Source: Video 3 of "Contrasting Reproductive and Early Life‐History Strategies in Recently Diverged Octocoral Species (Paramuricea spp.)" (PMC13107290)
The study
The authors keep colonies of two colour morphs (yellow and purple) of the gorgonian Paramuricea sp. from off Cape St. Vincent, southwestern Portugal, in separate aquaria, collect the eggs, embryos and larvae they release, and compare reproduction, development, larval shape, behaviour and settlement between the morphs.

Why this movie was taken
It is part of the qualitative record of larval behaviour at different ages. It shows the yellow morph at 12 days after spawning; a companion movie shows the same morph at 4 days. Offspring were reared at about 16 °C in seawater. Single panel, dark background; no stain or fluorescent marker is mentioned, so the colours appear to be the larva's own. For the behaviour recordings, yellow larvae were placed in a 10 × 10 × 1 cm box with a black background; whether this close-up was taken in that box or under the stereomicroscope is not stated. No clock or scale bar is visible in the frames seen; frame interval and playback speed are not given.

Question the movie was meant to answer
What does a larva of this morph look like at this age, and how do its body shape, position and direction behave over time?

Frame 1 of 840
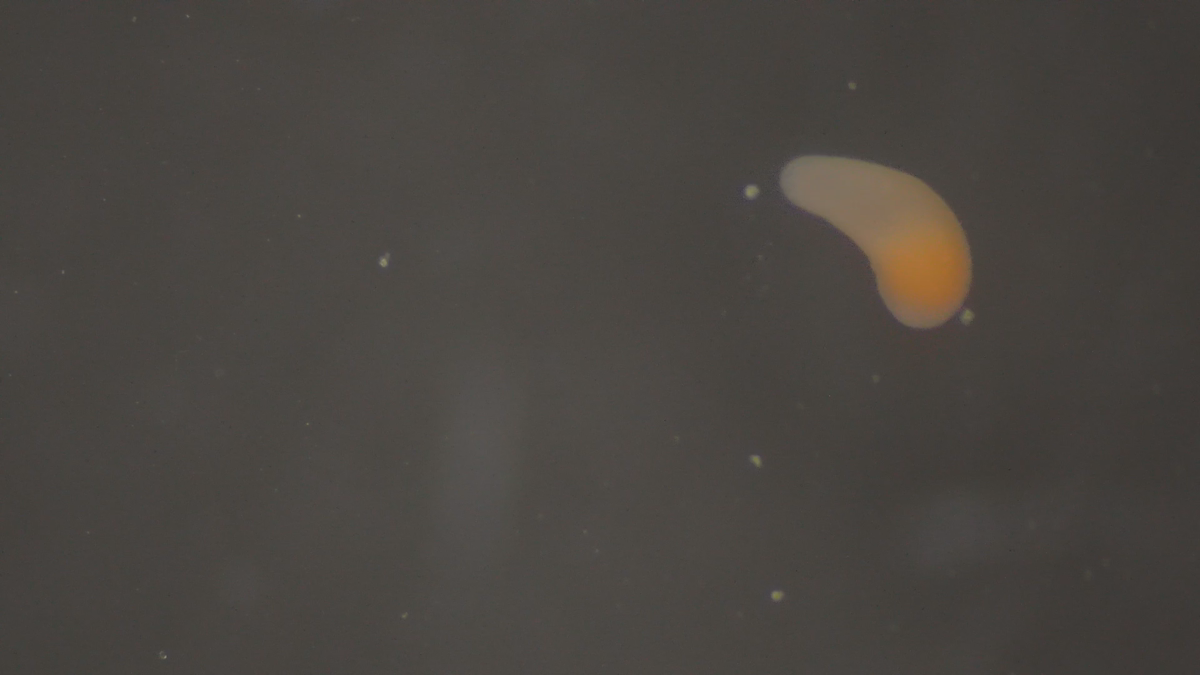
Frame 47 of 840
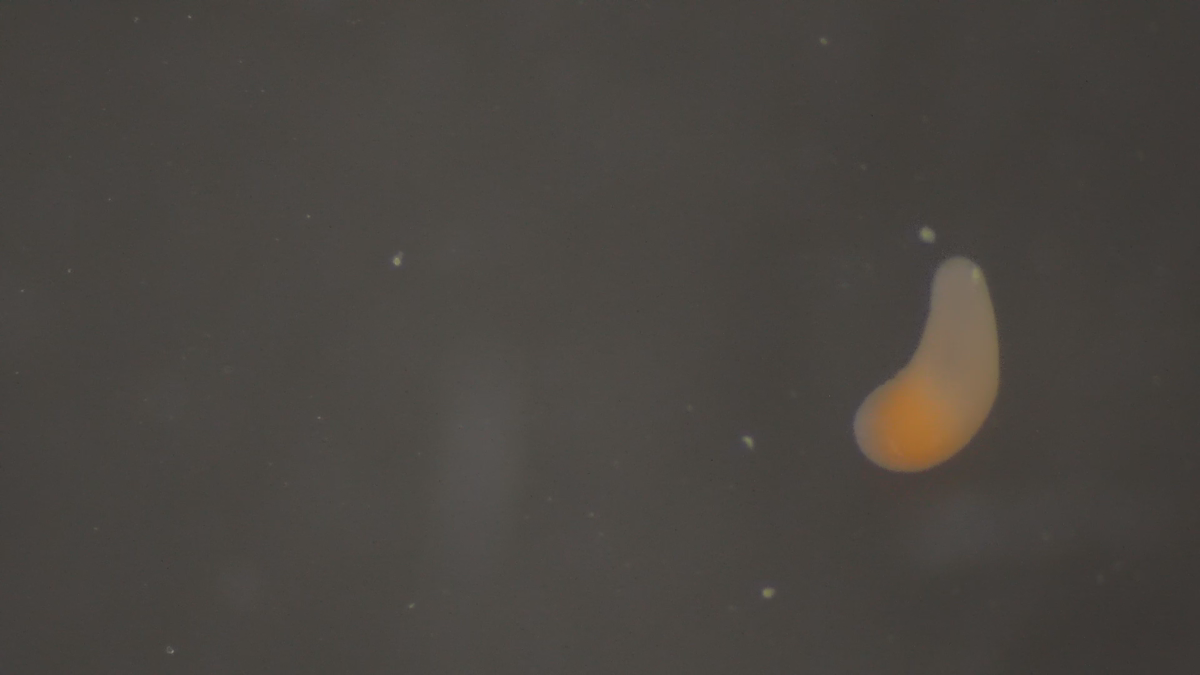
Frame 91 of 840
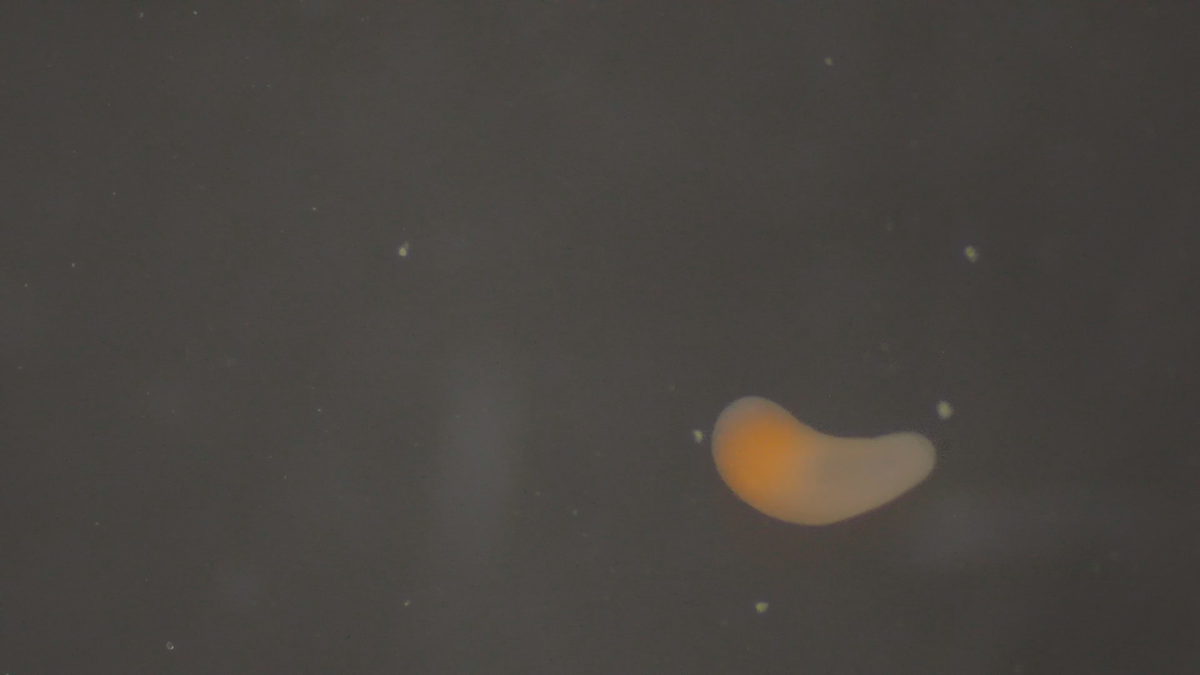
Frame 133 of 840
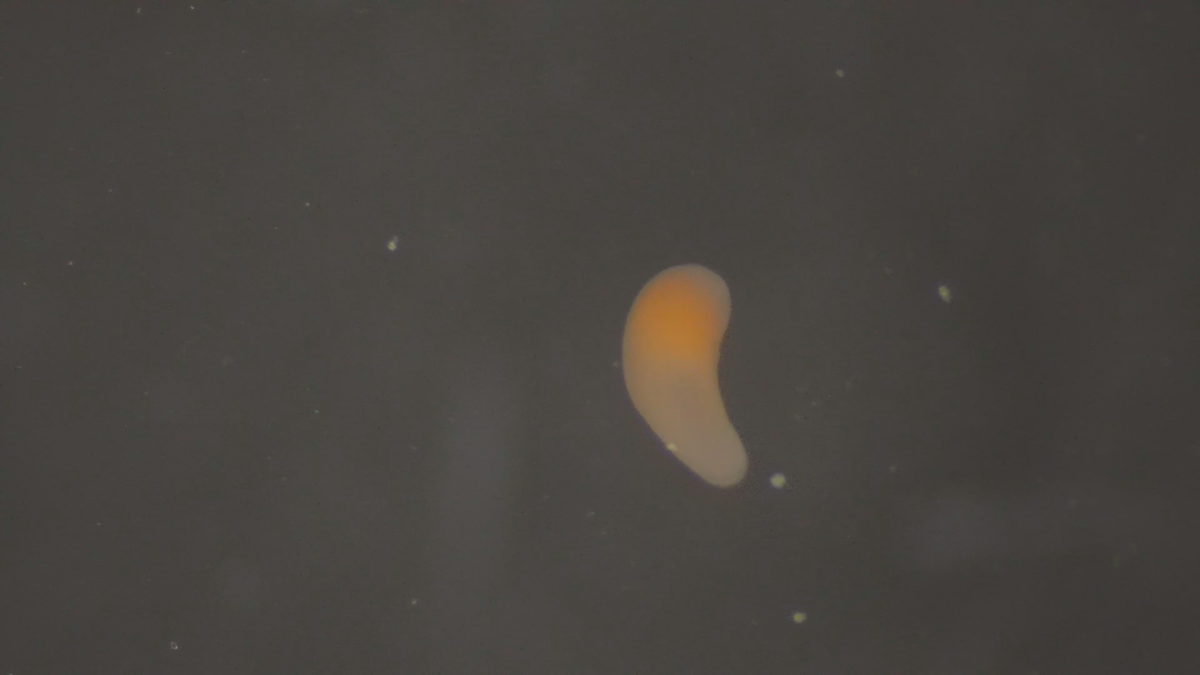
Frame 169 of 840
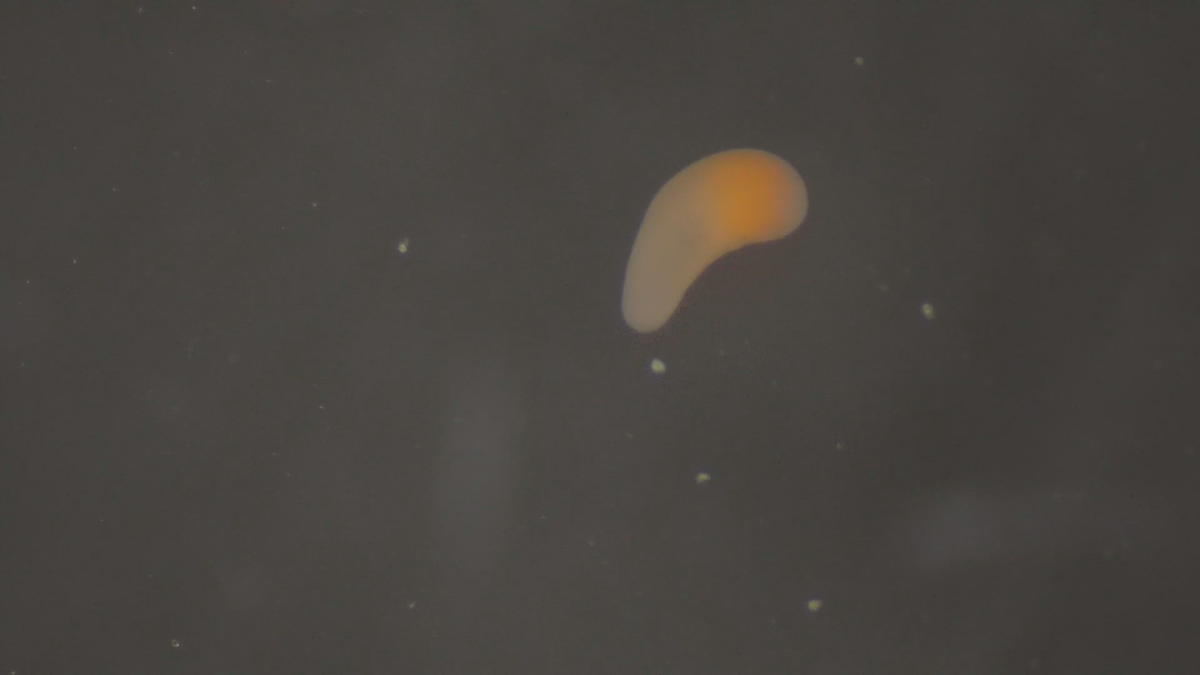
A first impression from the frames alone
A particle is towed at a nearly fixed gap for two laps, then slips back, suggesting a trailing mucus thread. Seen: one particle keeps its gap and bearing behind the rear through two circles, while free particles that pass close to the same rear end are shed and left behind. From about frame 490 its gap widens strongly. Inference: an invisible elastic mucus strand joins it to the larva and then stretches or slips. Known from other planulae: mucus can slow larvae at surfaces and aid adhesion. A towed strand would mean this morph secretes mucus while still travelling at 12 days.

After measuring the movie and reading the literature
Coral larva tows an invisible, speck-studded raft
In one film, a single 12-day-old coral larva swimming in circles carries a bright particle and five faint specks that keep fixed places relative to each other for about two laps, as if set in one clear sheet or web, before falling behind.

Untested first: no stain, depth measurement or visible strand tells us what the material is, and almost no free bead passed through the very spot of the towed particle (one, five samples, no closer than 30 px). Everything below concerns one larva in one movie.

A 12-day larva of the yellow Paramuricea morph swims in circles with its orange end leading. The first reader noticed a particle following its narrow rear and suspected a mucus thread. The following is real. For about two laps the particle stays 55 ± 10 px from the rear tip on the inner side. At the same gap, 0 of 6 free particles follow the tip (ratios -0.27 to +0.20), against 0.85 for the towed one. Near frame 490 the gap opens, reaching 169 px by frame 585.

The particle has company. Views that turn with the animal show five faint specks standing still beside it, and raw single frames show them at the predicted places in 53-96% of samples, against 0-1% at turned control places. All 5 turn with the larva, about 2.1-2.2 laps against its 2.16, and keep their distance to the particle within 3 px SD. Constant spacing alone would prove little, because free pairs far from the larva keep it too; but those pairs do not rotate, and free pairs that come close inside the orbit drift apart. An unseen cohesive material joining the specks is the best inference: a raft or web rather than a single thread. After the slip only one to three specks can be followed at a time; they suggest that the raft lags, and stirred water may then carry it.

Mucus from the larva is a leading idea. Stony coral larvae are reported to make mucus strings that catch particles while swimming, and the paper labels pores on a 9-day yellow larva. A flake of culture slime stuck to the animal would look the same, and purple larvae elsewhere touch visible debris. Elastic stretch is not shown: the gap breathes once per lap, as drift or tilt could cause.

The source passages and Figures 8, 9, 10 and 13 report no towed material; mucus is scored on eggs and embryos, absent in yellow. I found no octocoral larva report of this kind in the papers searched. The 4-day yellow movie shows no steady companion specks, a weak negative. Staining freshly rinsed larvae with a lectin, with tracer beads added, would separate secretion from pickup.

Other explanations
1. Picked-up flake of culture slime or aggregate stuck to the larva. For: larvae in Videos 5 and 6 touch visible debris. Against: nothing in this movie. About 35%.
2. Cohesive flake held only by flow, without attachment. For: depth unknown; water inside the orbit turns (free track 33 and the towed particle swing 0.72 lap about each other while the larva makes 1.04, after the slip). Against: 0 of 6 free particles at the same gap follow. About 10%; after about frame 560 flow may explain much of the circling.
3. Separate particles entrained in a wake. Against: free pairs that come close inside the orbit change distance strongly (tracks 18-19, SD 22 px, 40-125 px apart; 27-29, SD 47). For: free pairs far from the larva keep constant distance (SD 0.6-2.1 px), so constancy alone proves little; but none of them rotates (0.00-0.01 lap). About 4%.
4. Artefact (lens dust, reflection, filter rim). Against: specks are raw-frame peaks that rotate with the larva. About 1%.
5. One particle on a single elastic thread, literally. Against: five further specks share the motion. About 5%.

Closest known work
Nearest: PMC4100773 (Lophelia pertusa larvae; passages opened). While swimming with food particles the larvae 'produced a mucus string in which particles adhered', and mucus cell openings are shown by SEM; it cites Caryophyllia smithii larvae trailing mucus strings (original not opened). Same: swimming anthozoan larva with particles held in material it carries. Differs: stony coral, feeding test, description only. Left as new: a tracked, extended assembly carried beside the rear of an octocoral larva and then lost, if the material is mucus.
PMC7581755 (Mediterranean octocoral larvae including Paramuricea clavata; opened) and PMC8340903 (Dentomuricea larvae; opened): no match for the mucus or thread words searched.
PMC4740404 (Lophelia mucus by holography; abstract only): adult polyps.

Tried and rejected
Results against or weakening the reading: constant spacing alone is not diagnostic, since distant free pairs also keep it. Tracks of bright peaks did not independently pick up the specks, which fell below that threshold; the lower-threshold raw-frame test then found them. The mirror control is close to the real score at frames 361-480 and equal or higher in several windows after 480. Template correlation is no better than its mirror after frame 481. A polygon test for free particles crossing the raft returned zero for every track without a working positive control and is discarded. Free track 29 near the former site followed at 0.32, after the slip. Track 34 was rejected as the larval outline. Whether the raft causes circling is undecided: the circle did not widen after the slip (radius 141, 159, 139, 107 px by lap), but body shape changed too. The Video 2 control uses an unsteady body axis.

